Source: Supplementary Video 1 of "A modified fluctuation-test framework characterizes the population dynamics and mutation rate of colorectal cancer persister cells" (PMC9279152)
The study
The authors combine cell assays and mathematical modelling to follow human colorectal cancer cell lines during targeted therapy, focusing on "persisters", cells still alive after weeks of a drug dose that is lethal to most of the population.

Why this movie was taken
It is part of the live-imaging description of persister behaviour. DiFi clone B3 cells were treated with the anti-EGFR antibody cetuximab (100 µg/ml) for 14 days; the survivors were then labelled and filmed with drug pressure maintained. Left panel: nuclei (NucBlue, blue). Middle: CellEvent caspase-3/7 reporter (green), marking caspase activation, used to detect cell death. Right: merge. Widefield microscope, ×20 objective, one field of view, one image every 45 min; monitoring was planned for 5 days. The printed clock, in days, runs from 0.03 to 4.22 and counts imaging time, not time since drug addition. White arrows were added by the authors as a guide to the eye. Scale bar 200 µm.

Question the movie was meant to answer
What do individual surviving cells do over several days under continued drug, in terms of division, death or neither?

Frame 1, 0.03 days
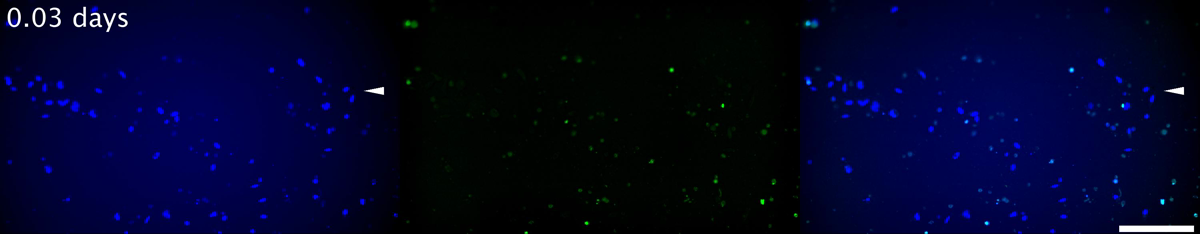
These are DiFi colorectal cancer cells, a line known from other work to carry extra copies of EGFR and to depend on its signalling for growth and survival. Cetuximab blocks ligand binding to the receptor. MAPK and PI3K signalling then fall, so sensitive cells typically arrest in G1 and many tip into mitochondrial apoptosis, in which executioner caspases 3 and 7 dismantle the cell. The CellEvent reporter is cleaved by those caspases, freeing a dye that binds DNA, so it marks cells that have committed to dying; NucBlue marks all nuclei, living or dead.

After 14 days of drug, the survivors form a sparse population of scattered cells and loose clusters separated by empty ground. Many have smooth, oval nuclei with little or no caspase signal, including the one beside the authors' arrow, so they are probably alive. Among them lie many small, compact caspase-positive bodies, most likely condensed or fragmented nuclei from cells that died before or around the start of filming. The faint, larger nucleus-shaped signals in the close-up could be weak caspase activity or merely background dye.

One time point cannot separate durable arrest from slow cycling balanced by death. Following individual nuclei under continued drug can test that.

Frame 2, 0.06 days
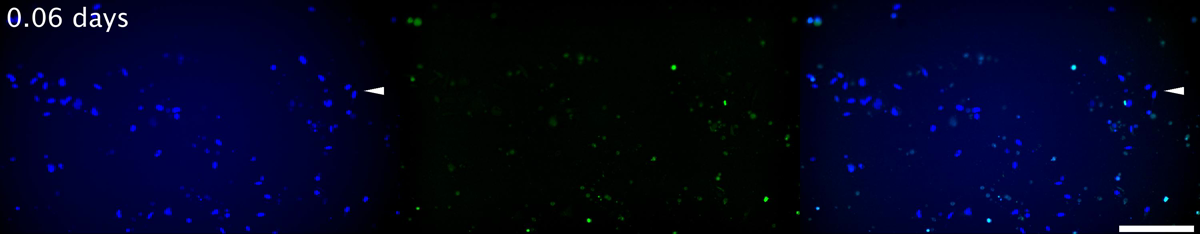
The persisters largely hold their state over this 45-minute step. Most of the smooth nuclei, including those beside the arrow, keep nearly the same arrangement, and I see no clear mitosis. That fits cells held in arrest while EGFR is blocked, but the interval is too short to rule out slow cycling.

What changes is mostly the dead material. In the close-up, several compact caspase-positive bodies vanish from their places and others turn up tens of micrometres away, while the rest keep their relative positions. The movers are probably apoptotic cells or fragments that have lost adhesion and drift in the medium. The large, diffuse signal that appears near where a bright compact body was lost could be such a body out of focus, so I would not count it as a new death. One faint nucleus-sized signal brightens slightly, which could be rising caspase activity or a focus change; it needs to persist to count.

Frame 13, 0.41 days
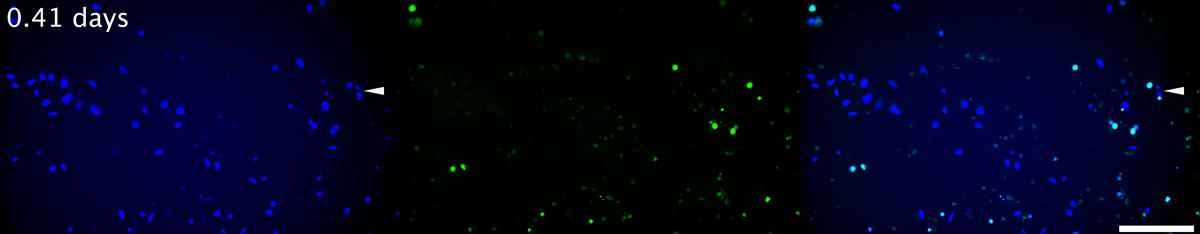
Some persisters are now dying and one has probably divided, so the day-14 survivors are neither all safe nor all arrested. Within about four hours, roughly ten nuclei become strongly caspase-positive: several near the arrow, others along the lower edge and a pair across the field. One of the two nuclei beside the arrow shows it clearly: its signal appears large and soft, then sharpens within a step or two into a compact body that stays put. The distant pair brightens more gradually. Signal arising over existing, stationary nuclei indicates new deaths rather than drifting debris, although a newly added reporter still loading could sharpen this wave. Two of these nuclei already lose both reporter and NucBlue, probably by lysis. EGFR blockade probably keeps such cells near the mitochondrial apoptotic threshold.

The arrow's other nucleus has a different fate. A bright positive body settles beside it at 0.25 days and shrinks to a remnant. By 0.38 days the NucBlue profile is a dumbbell, and at 0.41 days two caspase-negative nuclei lie about 20 µm apart where one had been, the freely visible one about half its area. The adjacent body hides the mitotic figure, but division is the likeliest reading, since no neighbour is missing. Most other nuclei do neither.

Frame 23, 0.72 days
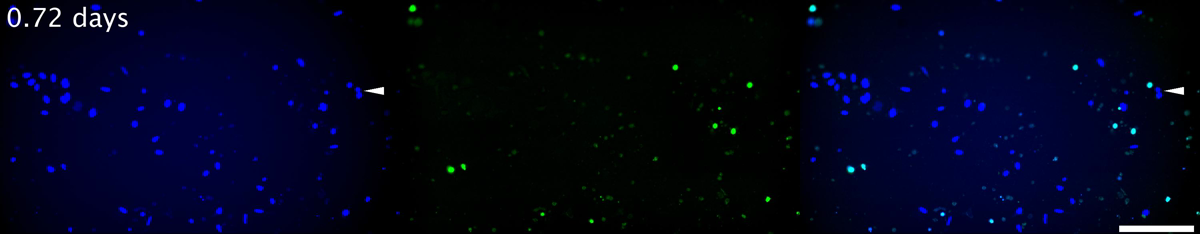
The pair beside the arrow now behaves like fresh daughters. Once the positive remnant clears at about 0.47 days, two caspase-negative nuclei stand nearly 30 µm apart, each about two-thirds the area of the nucleus they replaced. Over the next six hours both enlarge, the one farther from the upper edge by roughly half, and at 0.72 days they touch again. Separation, growth and reattachment fit two G1 nuclei re-expanding after mitosis and daughter cells spreading, so at least one persister has probably completed a cycle under EGFR blockade. The remnant was probably a passing dead body, because both nuclei outlast it.

Other persisters neither divide nor die in obvious numbers, but they are motile. In the caspase-negative cluster on the far side of the field from the arrow, one cell at the edge travels roughly 40 µm in about two and a half hours and tucks in against its neighbours. An elongated nucleus nearby turns and glides. Such directed, shape-changing movement needs a working cytoskeleton and adhesions, so the drug has not shut these cells down.

Most cells that became caspase-positive near the arrow stay bright and in place, and no clear resident activation joins them, so death comes intermittently.

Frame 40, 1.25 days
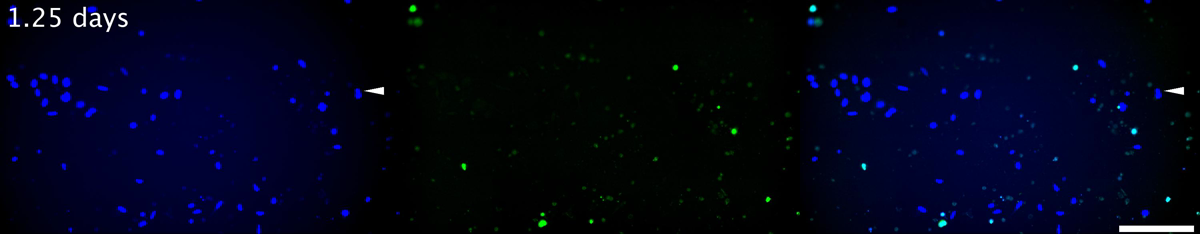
The persisters that activated caspase earlier now disappear in two ways, while caspase-negative cells stay attached or migrate. In the distant dying pair, one body becomes larger and rounder over about six hours, leaves its place at 1.03 days and shifts about 60 µm. A single large positive body then turns up about 185 µm farther on, near the lower edge, moves along it and comes to rest at 1.16 days beside another dead body. It is probably the same apoptotic cell, rounded up, detached and resettled, rather than a new death. Two bright bodies near the arrow instead fade where they lie over roughly twelve hours, losing NucBlue as well, which fits terminal lysis with DNA loss. Either way, the standing number of caspase-positive cells underestimates cumulative death.

Below the far cluster, one solitary elongated cell travels about 130 µm in ten hours, its nucleus turning with its path, so motility continues under EGFR blockade. In head-and-neck cancer cells, prolonged cetuximab reduced motility (PMC7933308), so this may depend on cell type or on the persister state.

The probable daughters beside the arrow stay pressed together and caspase-negative. I see no further mitosis in this interval, so division is rare here.

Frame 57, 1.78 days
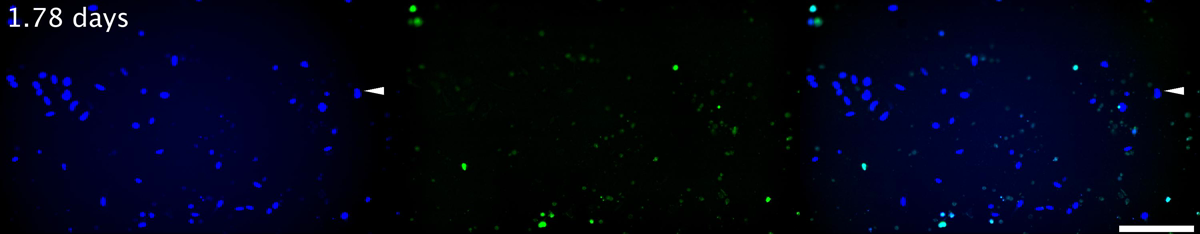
The persisters keep moving without further visible division, so continued EGFR blockade still has not made them inert. In the close-up, one caspase-negative cell leaves its neighbour and travels about 90 µm over nearly 13 hours: it covers more than half of that in the first four or five, pauses and drifts sideways, then moves on. Its nucleus lengthens along the path, as expected when the cytoskeleton pulls it along. Meanwhile, a cell on the edge of the far cluster presses inward and elongates, whereas several others barely move. Motility therefore varies from cell to cell and comes in bouts, and the parting pair were two cells from the start.

Death adds one clear case. Near the lower edge, a resident elongated nucleus lying beside dead bodies contracts and rounds at about 1.6 days. Caspase signal rises over it from about 1.66 days and is strong by 1.78. Contraction just before the signal fits apoptotic collapse and chromatin condensation in a cell that had stayed negative for a day and a half. One bright body below the arrow dims abruptly around 1.5 days, leaving a weaker residue in place; late apoptotic lysis with DNA loss, or partial detachment, could explain that.

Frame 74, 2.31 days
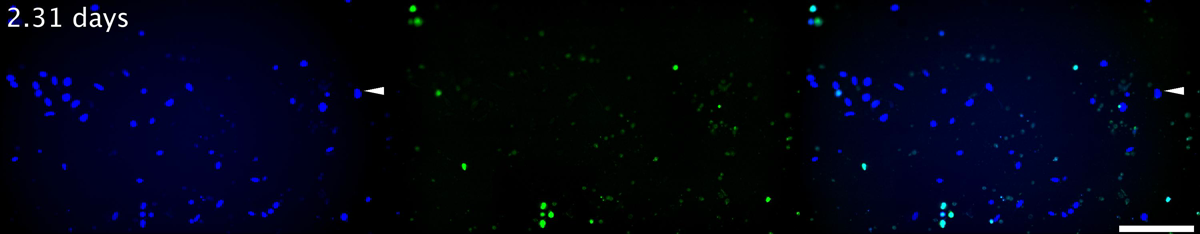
Death and migration continue side by side in these persisters. Within the far cluster, a resident nucleus becomes caspase-positive between about 1.91 and 1.94 days and stays put, a switch within one or two image intervals in a previously negative group. The nucleus near the lower edge that activated earlier climbs to its full signal.

A large, rounded caspase-positive body also appears for one image below the far cluster at 2.22 days. By the next image a similar body has come to rest about 150 µm away, beside the dead cells near the lower edge. That displacement in 45 minutes fits a detached apoptotic cell floating and settling; where it died cannot be seen. The solitary elongated cell nearest its path is not the victim: it stays caspase-negative and crawls on, its nucleus turning as it goes.

In the close-up, one cell runs about 65 µm in little over two hours, ending near another migrating cell. They resemble fresh daughters for a while, then part with changed headings, perhaps by contact repulsion. Both existed beforehand, so this is an encounter, not a division; I see no mitosis.

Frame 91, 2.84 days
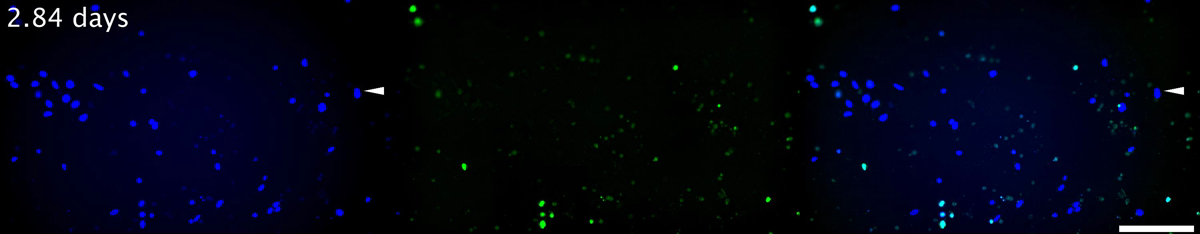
The persisters continue to migrate and make contacts without further visible division, and new caspase activity is limited to one small nucleus below the far cluster, which begins to brighten faintly in the last few hours. In the close-up, one of the two cells that met earlier travels about 70 µm over nearly 13 hours toward a smaller, almost stationary nucleus, touches it at around 2.66 to 2.75 days, then slides round until the nuclei overlap. That ending would pass for a recent division in a still image, but these are two separate cells converging. The other partner moves mostly in the first four to five hours, then slows as its elongated nucleus rounds up, probably because cytoskeletal tension relaxes. It shows no mitotic condensation or splitting. The paired nuclei beside the arrow barely move.

Within the far cluster, the recently caspase-positive nucleus gradually dims in place. This is probably late apoptotic membrane leakage and DNA loss, although drift out of focus could contribute; fading reporter should not be read as recovery. Caspase-negative neighbours persist, so one death has not visibly spread through the group.

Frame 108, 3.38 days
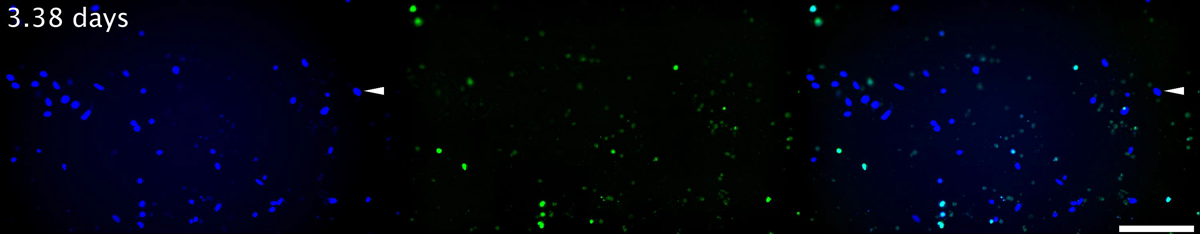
Death picks up again in these persisters, with three resident, previously attached nuclei becoming caspase-positive. In the far cluster, one switches on within about two hours, its signal swells over the next two to four, then shrinks and fades in place. By 3.38 days its NucBlue signal is lost too, leaving a faint residue. Losing both signals together favours terminal lysis with DNA loss, although detachment could contribute. The small nucleus below the cluster that had begun to brighten rises over about nine hours, peaks near 3.12 days and stays compact. A third, near the middle of the field, climbs from about 3.22 days and is well above background by the end. Onset is thus abrupt in one cell and takes hours in the others.

These staggered, separated deaths suggest that cells cross the apoptotic threshold individually after more than 17 days of EGFR blockade. Other persisters stay caspase-negative: one glides about 45 µm toward the cluster, and separate nuclei below it come together. The paired nuclei beside the arrow survive. I see no convincing mitosis in this interval.

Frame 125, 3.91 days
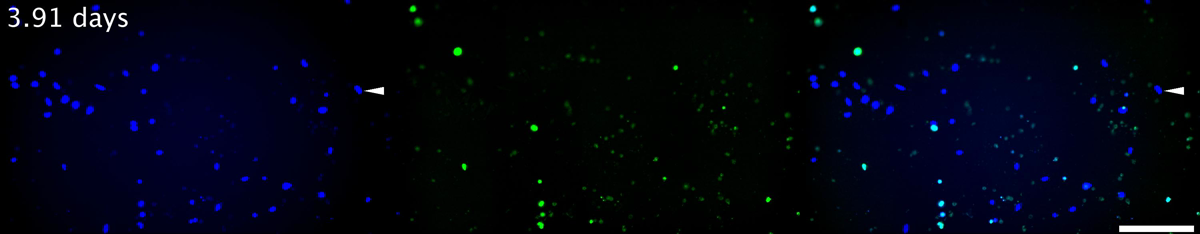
Several more resident persisters die, and a migrating cell is among them. Beyond the inner side of the far cluster, the caspase-negative cell that has just crawled up against a stationary neighbour switches on: its signal is absent at 3.47 days, faint by 3.56 and intense two to four hours later, while the neighbour in contact stays negative. This rise fits the feed-forward of executioner caspases known from other work. Recent motility therefore does not protect a persister, and the death does not visibly spread.

Lower down, the solitary cell that migrated far on the first day and then settled also turns positive, from about 3.44 to 3.53 days, and shrinks. A small resident nucleus in the lower field begins a slower rise at about 3.7 days, and one of two overlapping, moving nuclei near it carries a weak, growing signal. The nucleus that turned positive mid-field peaks near 3.44 days, then loses most of both signals, as does the compact body below the cluster, probably by lysis.

The largest new positive body is not a local death: it appears near the upper edge at 3.72 days, shifts about 95 µm by the next image and then stays put, like a detached apoptotic cell settling.

Most cluster members and the pair beside the arrow persist. I see no mitosis, so these losses are not replaced here.

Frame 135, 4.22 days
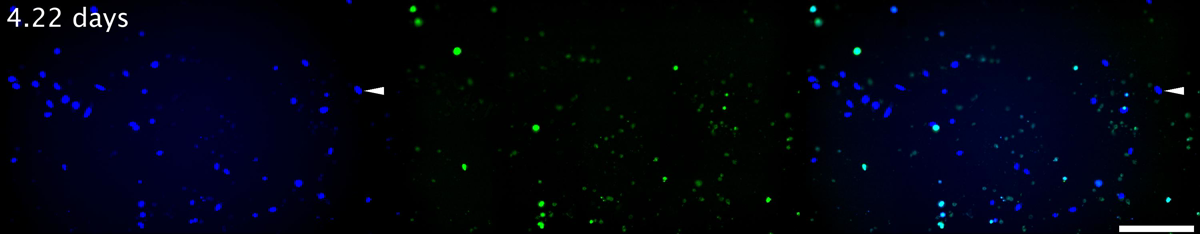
The persisters end the movie mostly caspase-negative and motile, with death under way in a few. Two small resident nuclei brighten steadily in place: one in the lower field, and one close to the larger nuclei near the arrow, whose signal roughly doubles. Their slow, sustained rise over hours, with NucBlue retained, fits early apoptosis. A nucleus at the upper edge gains signal over the last five or six hours, too late to follow. The remains of the solitary migrant below the far cluster dwindle, probably by disintegrating.

Two overlapping nuclei move together by about 30 µm and finally merge into one round profile. The growing caspase signal follows only one of them, so this may be a dying cell carried, or being engulfed, by a living neighbour, or a cell that still moves while its caspases come on. Elsewhere, one caspase-negative cell crawls about 50 µm in seven and a half hours and stops close to a stationary nucleus; the resulting pair could pass for daughters, but it is an encounter.

The two nuclei beside the arrow, probably daughters of one early division, remain together and caspase-negative. Across more than four days, this field shows durable survival, scattered and unsynchronised death, and one probable division. Other divisions could be missed between images, so slow cycling is supported here but its rate is not measured.

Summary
DiFi cells depend on EGFR signalling, which cetuximab blocks. The persisters left after 14 days appear viable and largely non-proliferating, probably near the threshold for mitochondrial apoptosis. When a cell crosses it, executioner caspases cleave the reporter. Filming opens on scattered caspase-negative nuclei among many small positive bodies, probably older dead cells. A first wave of about ten activations comes within four hours; some of these bodies then fade in place, and one detaches and resettles by 1.16 days. Beside the authors' arrow, one caspase-negative nucleus becomes two smaller ones between 0.38 and 0.41 days; they enlarge, rejoin and stay caspase-negative to the end, so this is probably a division. Resident deaths then come singly: near the lower edge from 1.66 days, in the far cluster at 1.91 to 1.94 and again near 2.9, below the cluster from about 2.8, mid-field from 3.22, and in two cells that had migrated near 3.5 days. A few more nuclei are brightening at 4.22 days. Meanwhile, survivors crawl tens of micrometres, sometimes over 100 µm, in bouts, meeting and parting in pairs that can mimic daughters.

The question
All three fates occur. Most persisters do neither: they stay attached and caspase-negative for days. A substantial minority die at different times; resolvable caspase-negative nuclei fall from about 40 after the first wave to under 30, though merging and cells leaving the field add to that drop. At least one probably divides. Survival is clearest in the far cluster at 0.03, 1.78 and 4.22 days; death at 0.12 to 0.41 and 2.9 to 3.9 days; division beside the arrow at 0.38 to 0.72 days. The movie answers partly. A positive body lies against the dividing nucleus, hiding the mitotic figure, but no neighbour is missing and both products outlast that body. Mitosis could also fall between 45-minute images, cells overlap, and this is one small field. It therefore supports rare, slow cycling that does not match losses here, without giving a division rate.

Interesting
A persister probably completes mitosis after two weeks of cetuximab, and its daughters neither die nor visibly divide again for nearly four days. Division under drug would give persisters a chance to fix new mutations. I am fairly confident of the division, not of what allows it; a FUCCI reporter with EdU labelling could show how many persisters cycle and how slowly.

Motility varies greatly: some solitary cells travel far while many cluster members barely move. In head-and-neck cancer cells prolonged cetuximab reduced motility and favoured G1 arrest in colony centres (PMC7933308). Here at least two cells that had migrated later died, so movement does not mark safety. I am confident of the movement, but not of its cause. Tracking with a membrane marker, with and without FAK or Src inhibition, could test this.

Dead cells have different fates. Some fade where they lie, losing reporter and NucBlue; one member of the distant pair detaches and resettles, while its partner stays bright to the end. End-point counts could therefore misstate cumulative death. I am fairly confident; annexin V, a membrane-permeability dye and counts of floating cells would separate lysis from shedding.

Late on, two overlapping nuclei travel together while a slowly growing caspase signal follows only one. It could be a dying cell carried or engulfed by its neighbour, or slow, perhaps sublethal caspase activity in a cell that still moves. My confidence is low. Longer filming with a membrane marker and a ratiometric caspase sensor, with and without a caspase inhibitor, could decide.

